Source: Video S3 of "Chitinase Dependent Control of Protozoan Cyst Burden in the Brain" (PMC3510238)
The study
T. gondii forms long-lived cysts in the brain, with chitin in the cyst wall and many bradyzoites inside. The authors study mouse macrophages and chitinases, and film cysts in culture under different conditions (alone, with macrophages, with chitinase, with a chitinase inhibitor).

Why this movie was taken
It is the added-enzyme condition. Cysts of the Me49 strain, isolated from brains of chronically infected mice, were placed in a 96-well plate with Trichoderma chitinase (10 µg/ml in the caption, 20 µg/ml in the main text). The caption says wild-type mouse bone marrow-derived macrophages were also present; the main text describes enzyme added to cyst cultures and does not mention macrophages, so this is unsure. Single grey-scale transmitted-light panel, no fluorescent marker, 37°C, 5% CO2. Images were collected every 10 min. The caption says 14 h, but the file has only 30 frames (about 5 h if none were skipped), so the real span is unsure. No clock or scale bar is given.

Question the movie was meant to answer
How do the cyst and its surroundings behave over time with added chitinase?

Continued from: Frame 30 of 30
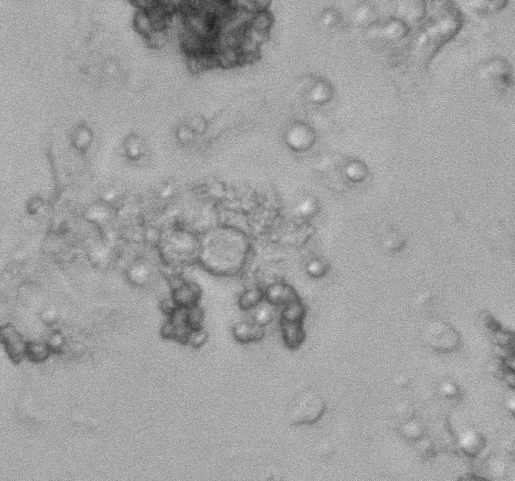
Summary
A Toxoplasma tissue cyst holds bradyzoites inside a glycoprotein-rich wall. Chitinase has been reported to degrade that wall, though whether it contains true chitin is disputed (PMC7056803). Times assume 10 min per frame; companion movies with the same 14 h caption have only 66–75 frames, so the caption is a poor guide to length. At 0 min the cyst was round, rimmed and evenly granular. By 10–20 min it appeared as two joined bodies, each narrower than the original but together of similar estimated volume: one cyst reshaped, or two lying together. From 20 to 50 min the granular cores shrank and paled, while adherent cells apparently drew red cells into a taut cord and a mass against the upper body. At 60 min the core margins of both bodies were lost and fine granules appeared outside; by 70 min the upper rim had gone and hundreds of small bodies, probably bradyzoites, had spilled out. By 80 min this material had thinned and drawn in. Through 290 min it stayed largely beside the remnant, alternately spreading and contracting, while rounded compartments swelled and collapsed. Neighbouring cells, probably macrophages, repeatedly contracted and respread. No parasite uptake was seen.

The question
The movie answers this partly. With chitinase added, an intact cyst lost its rim and granular packing and released material abruptly (round in frame 1, cores still rimmed in 6, failing in 7–8), then did not rebuild an ordinary cyst through frame 30. The surroundings changed too: red cells aggregated, and adherent cells moved and changed shape beside the remnant (frames 6, 12, 17, 25–30). The study's other movies help. A cyst alone kept its round outline for all 75 frames, and one with macrophages and the chitinase inhibitor allosamidin kept a recognisable core for all 67. With untreated macrophages, a cyst was deformed and lost its clear outline only around frames 35–37. Release near frames 7–8 is therefore early, as expected if added enzyme speeds wall failure. The loose cells here rearrange as strongly as with macrophages and far more than with cysts alone, which supports the caption's statement that macrophages were present. This is still one cyst group per condition, without a chitin label or viability marker, so cell traction, handling or spontaneous rupture remain possible.

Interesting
First, release was abrupt, after about an hour, but it followed a quieter phase in which the cores became smaller and paler rather than swollen. The wall may fail at a threshold once enough polymer is cut, or be torn by the departing red-cell mass. I am moderately sure of the rupture, less sure of the shrinkage because focus and rotation could exaggerate it, and unsure of the cause. Faster imaging of labelled wall, with active versus heat-killed enzyme and with or without cells, would separate these.

Second, the released material stayed together instead of dispersing. Residual cyst matrix may glue bradyzoites together, a thin cell may carry them, or they may be dead or not moving; bradyzoites freed with trypsin mostly did not glide at first (PMC8683080). I am fairly sure of the cohesion, unsure of the reason. Fluorescent parasites with matrix, membrane and viability stains would test it.

Third, a smooth sphere beside the ruptured remnant persisted to frame 30. It may descend from the pale lobe already present before rupture in frame 6. Its width swung in the first hour after rupture, then from frame 13 mostly stayed within about a tenth of one value apart from a brief distortion near frames 21–22, so it did not enlarge steadily. It may be a sealed host bleb near water balance, a vacuole of an adherent cell, or a surviving cyst compartment. I favour a bleb with low to moderate confidence. Cyst-wall lectin, host-membrane dye and changes in medium osmolarity would distinguish them.

